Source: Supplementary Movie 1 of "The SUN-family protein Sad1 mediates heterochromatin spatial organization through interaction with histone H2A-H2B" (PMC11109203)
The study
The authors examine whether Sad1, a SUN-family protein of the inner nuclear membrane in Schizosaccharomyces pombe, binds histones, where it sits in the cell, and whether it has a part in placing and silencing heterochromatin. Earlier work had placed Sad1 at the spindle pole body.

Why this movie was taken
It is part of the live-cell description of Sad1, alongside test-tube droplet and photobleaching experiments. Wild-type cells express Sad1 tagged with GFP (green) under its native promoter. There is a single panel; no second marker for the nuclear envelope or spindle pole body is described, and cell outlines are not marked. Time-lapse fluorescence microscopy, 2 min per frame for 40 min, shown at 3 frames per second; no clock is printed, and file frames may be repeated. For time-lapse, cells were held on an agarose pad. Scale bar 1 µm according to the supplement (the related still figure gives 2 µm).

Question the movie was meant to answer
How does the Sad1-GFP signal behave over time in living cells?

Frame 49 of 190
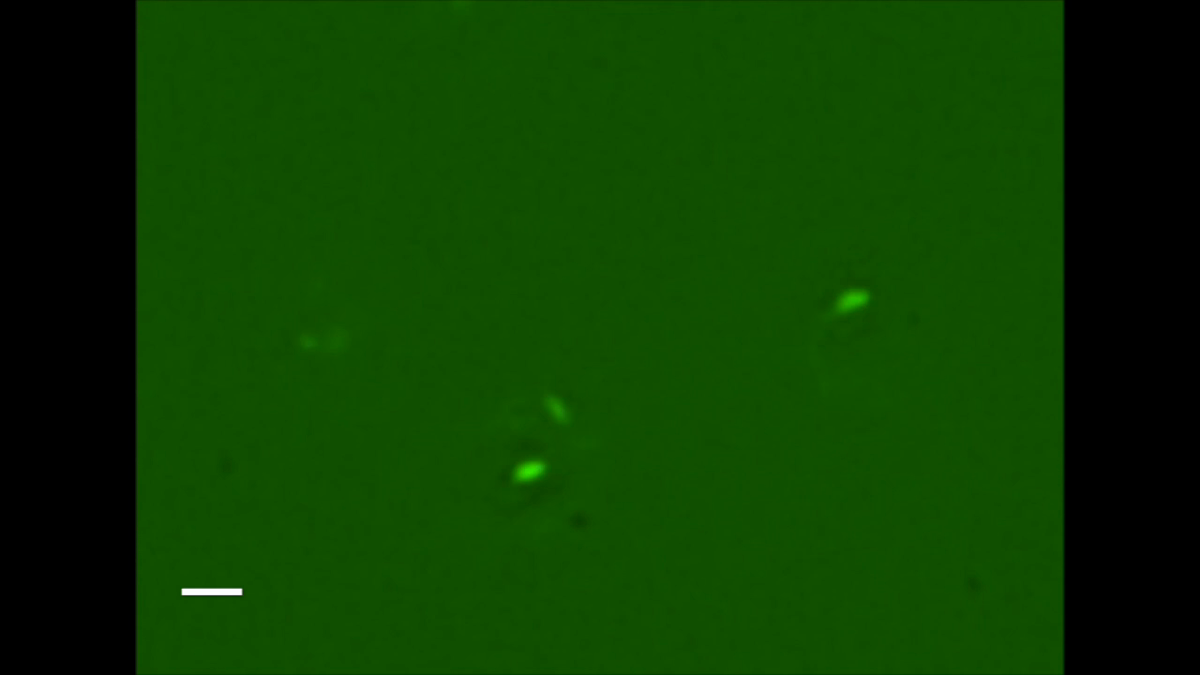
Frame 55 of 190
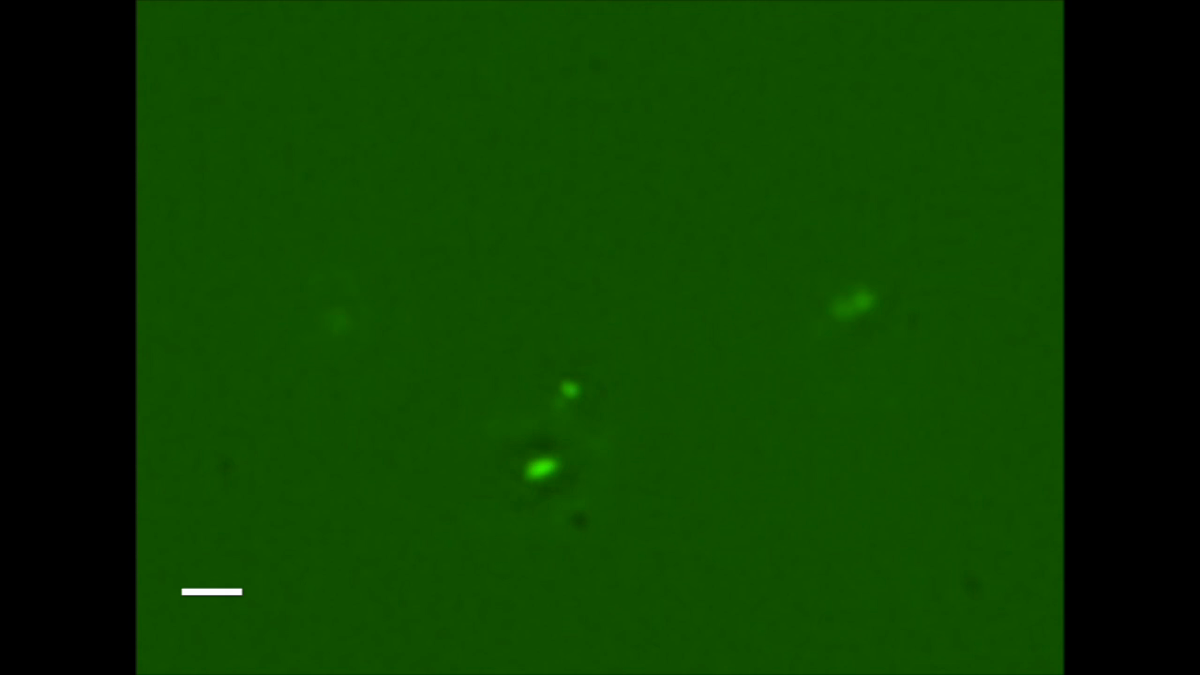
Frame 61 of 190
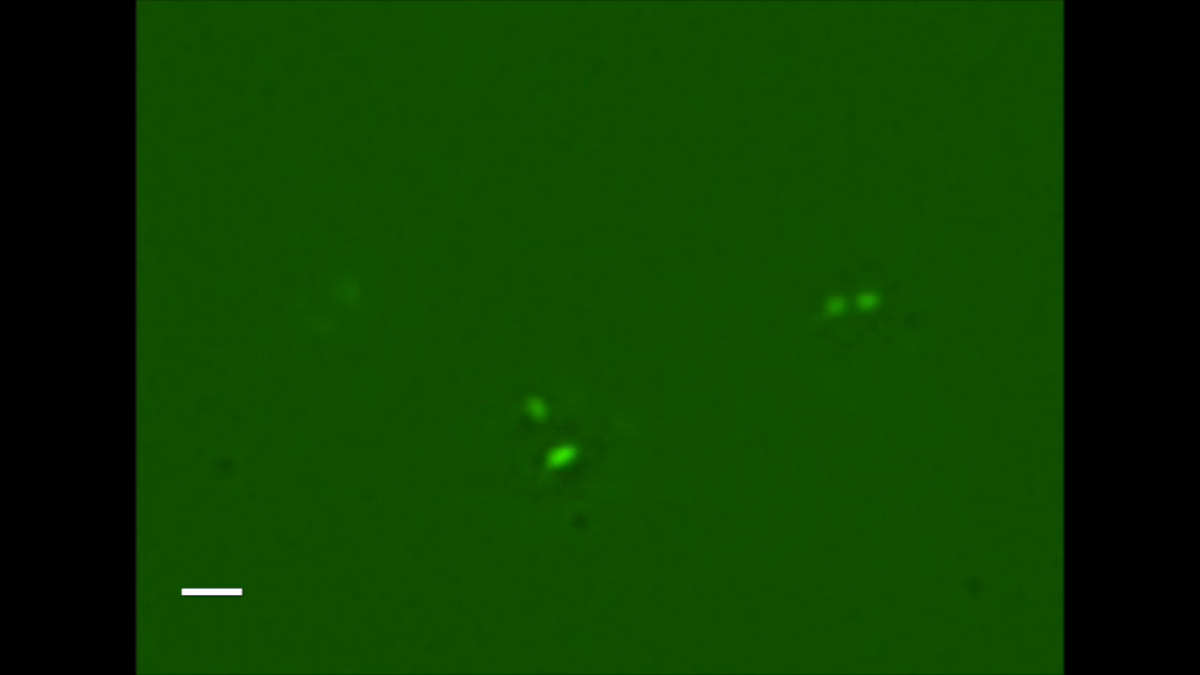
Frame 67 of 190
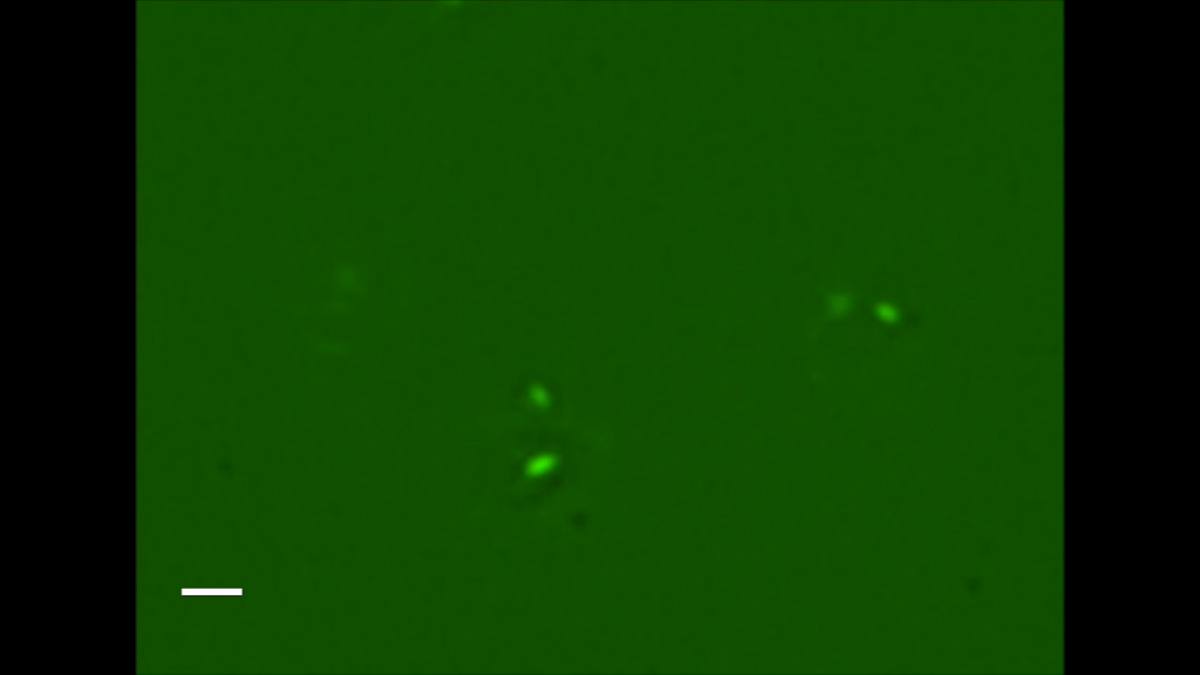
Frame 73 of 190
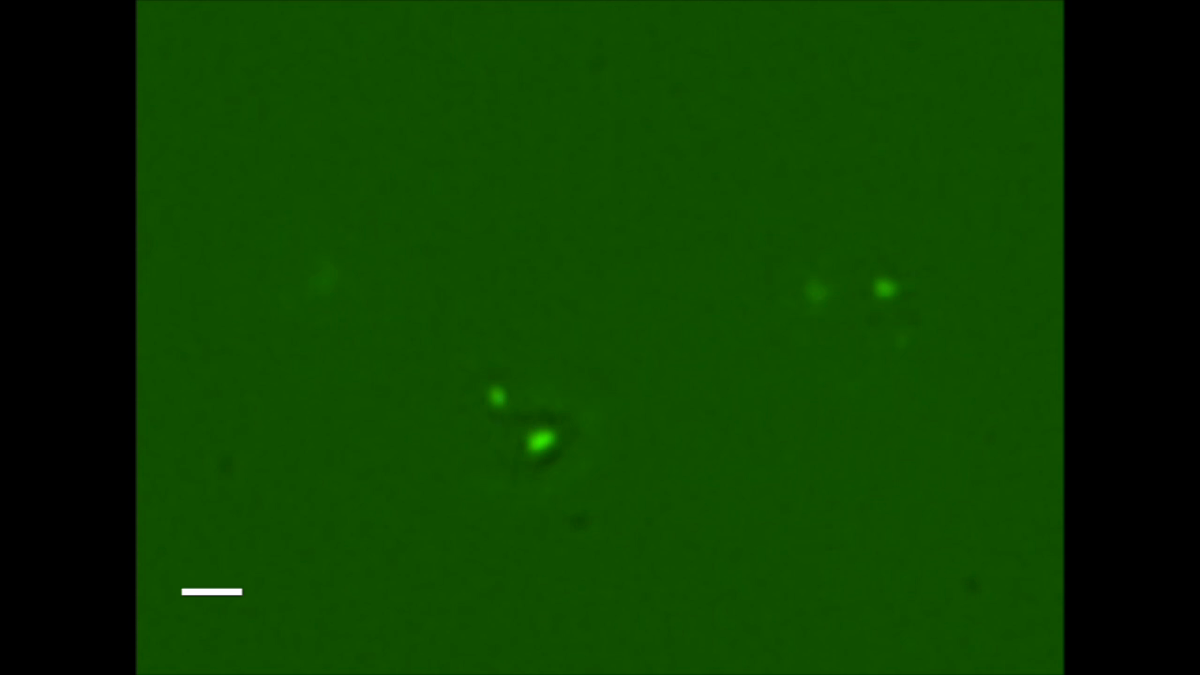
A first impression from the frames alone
One Sad1 assembly divides into two foci that separate in every image about a nearly fixed midpoint. Seen: one compact focus (frame 49) becomes two-lobed (55), resolves into two (61) and separates at each new image to about 2–4 µm (91), the range reflecting the uncertain scale bar. The midpoint wanders by only a few tenths of a scale bar and ends near where the single focus sat, while the foci move apart by several times that. Inference: a symmetric two-ended process, such as duplicated SPBs pushed apart by a spindle, fits better than one Sad1 cluster leaving a fixed SPB. It could still be fission of a Sad1 assembly, with half moving along the envelope. This is the only event where one Sad1 body clearly becomes two, so its cause matters for the whole movie.

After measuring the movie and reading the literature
One Sad1 spot splits, probably spindle pole separation
In one of three yeast nuclei filmed, a single bright Sad1 spot becomes two spots that move steadily apart over about 12 minutes, most simply the two spindle poles separating early in cell division, although nothing in the movie marks the poles or the spindle.

A fission yeast nucleus carries one spindle pole body (SPB) focus through interphase, and at mitosis the duplicated poles part. Is the one Sad1-GFP body that becomes two here that event, or a Sad1 condensate breaking up? The tests that would decide it, an SPB marker, labelled tubulin and z-stacks, cannot be run on this movie.

The event itself is real, in 1 of 3 nuclei. The file holds 16 distinct images played twice. In the right-hand nucleus a single focus becomes two-lobed at frame 55, resolves at 61 and separates at every later image, 21 to 122 px, nearly linearly. The midpoint's net shift is 8 px while the foci move 54 and 68 px, but the midpoint is not steady: it makes a 22 px excursion.

SPB separation is the best reading, about 70%. Both foci travel, growth is monotonic, the early pair together holds about the signal of the single body, and the parts are near equal in the first two images. The final distance, 2.0-4.1 µm depending on which stated bar is right, brackets known pre-anaphase spindles of 2.5-3 µm. That Sad1 marks both poles is established.

Several measurements go against it or weaken it. The left focus falls to about half the right in 5 of 7 images, perhaps from defocus. A secondary focus in the central nucleus is as bright as a daughter, so brightness does not identify a pole. A random walk with steps as large as those of the central foci matches the separation in 3.4% of runs. My attempt to locate the nuclear outline failed: the fit was no better in radius than on blank background, so whether the foci cross the nucleus is unknown. The mean rate is slower than the published maximum. Condensate fission keeps about 20%.

The source paper does not describe a split. It cites this movie and Fig. 6f for puncta that move at about 0.2 µm/min and 'can fuse'. Figs 3 and 6 and Supplementary Figs 6c and 8a show no such event. I saw no fusion of bright foci; the only two-to-one change in this nucleus is the loop restarting at frame 96. If the reading is right, some of the motion in this movie is mitotic pole movement. That is a caution about one movie, and does not test the paper's droplet or photobleaching evidence.

The nearest known result, Sad1-labelled poles separating on a spindle, leaves nothing new in the likely case. Decisive test: Sad1-GFP with Sid4-mCherry and labelled tubulin, in z-stacks.

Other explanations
1. Fission of a Sad1 assembly, one part staying on one SPB and the other leaving along the envelope: about 20%. For: the paper reports mobile envelope puncta; Supplementary Fig. 8a shows a wild-type cell with one large and one smaller distinct focus, like the central pair here; a daughter-bright second focus exists in this movie; unequal parts in 5 of 7 images; a random walk with the central foci's steps gives growth this monotonic and this large in 3.4% of runs (0.6% with the event's own step size). Against: near-equal first 2 images, linear growth, both foci travelling, though travel of a 'fixed' pole could be nuclear motion.
2. Two earlier foci overlapping in depth: about 8%. For: two round spots about 15 px apart fit better than one in all 9 pre-split images. Against: the central bright focus has a similar tail, suggesting an optical cause; overlap would have had to last 9 images.
3. Microtubule-independent SPB separation, known in drug-treated cells: about 2%; these cells are untreated.
4. Drift, saturation, splice: excluded for frames 49-95. The loop restart at 96 is a display artefact outside the event.

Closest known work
Nearest: PMC6765184 (opened, passages). Wild-type mitosis with Sad1-dsRed or Sid4-mRFP poles and tubulin at 2 min intervals; phase 1 to about 2.5 µm, phase 2 about 2.5-3 µm; maximum pre-anaphase rate 0.43±0.08 µm/min, anaphase A 0.31±0.22. Same: pole signals moving apart over a similar distance. Differs: marked spindle, 36°C, faster. What is left as new: nothing if this is pole separation; only that this movie, cited for puncta motion and fusion, probably includes it.
PMC6468777 (opened, passages): three-phase spindle kinetics, to about 3 µm in the first phase; tubulin.
PMC2953530 (opened, passages): Sad1-DsRed or Cut12-GFP SPBs separate slowly without microtubules in drug-treated cdc11-119 cells.
PMC5981266 (opened, passages): review of SPB duplication and separation; Sad1 relocates to a ring around the SPB at mitotic onset.
PMC7618776 (opened, passages): Sad1 at SPBs throughout the cell cycle.
PMC3693874 (opened, passages): tracking of paired mitotic SPBs, other markers.
PMC8967992 (opened, passages): nuclear radius 1.25 µm in mid-G2; I first used it as a ruler and have dropped that use.
Seen in search lists only: PMC6504903, PMC6379675.

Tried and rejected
Nuclear width as a ruler (about 115 px by eye, a check, giving 2.6 µm and 0.19 µm/min): withdrawn, because the circle fit returned 36-40 px, at its lower limit, and blank background did the same. Brightness as proof of two poles: withdrawn, because the central secondary focus is as bright as a daughter. Fixed midpoint as proof of a spindle: rejected; its steps are only slightly smaller than the single focus's, and the random-walk null gives 0.6-3.4%. Elongation as early duplication: set aside as probably optical. Bleaching as cause of the late dimming: not favoured, since the central bright focus holds at 42-49k except at frames 45 (31k) and 81 (39k). Envelope-signal loss as a mitotic sign: not established.

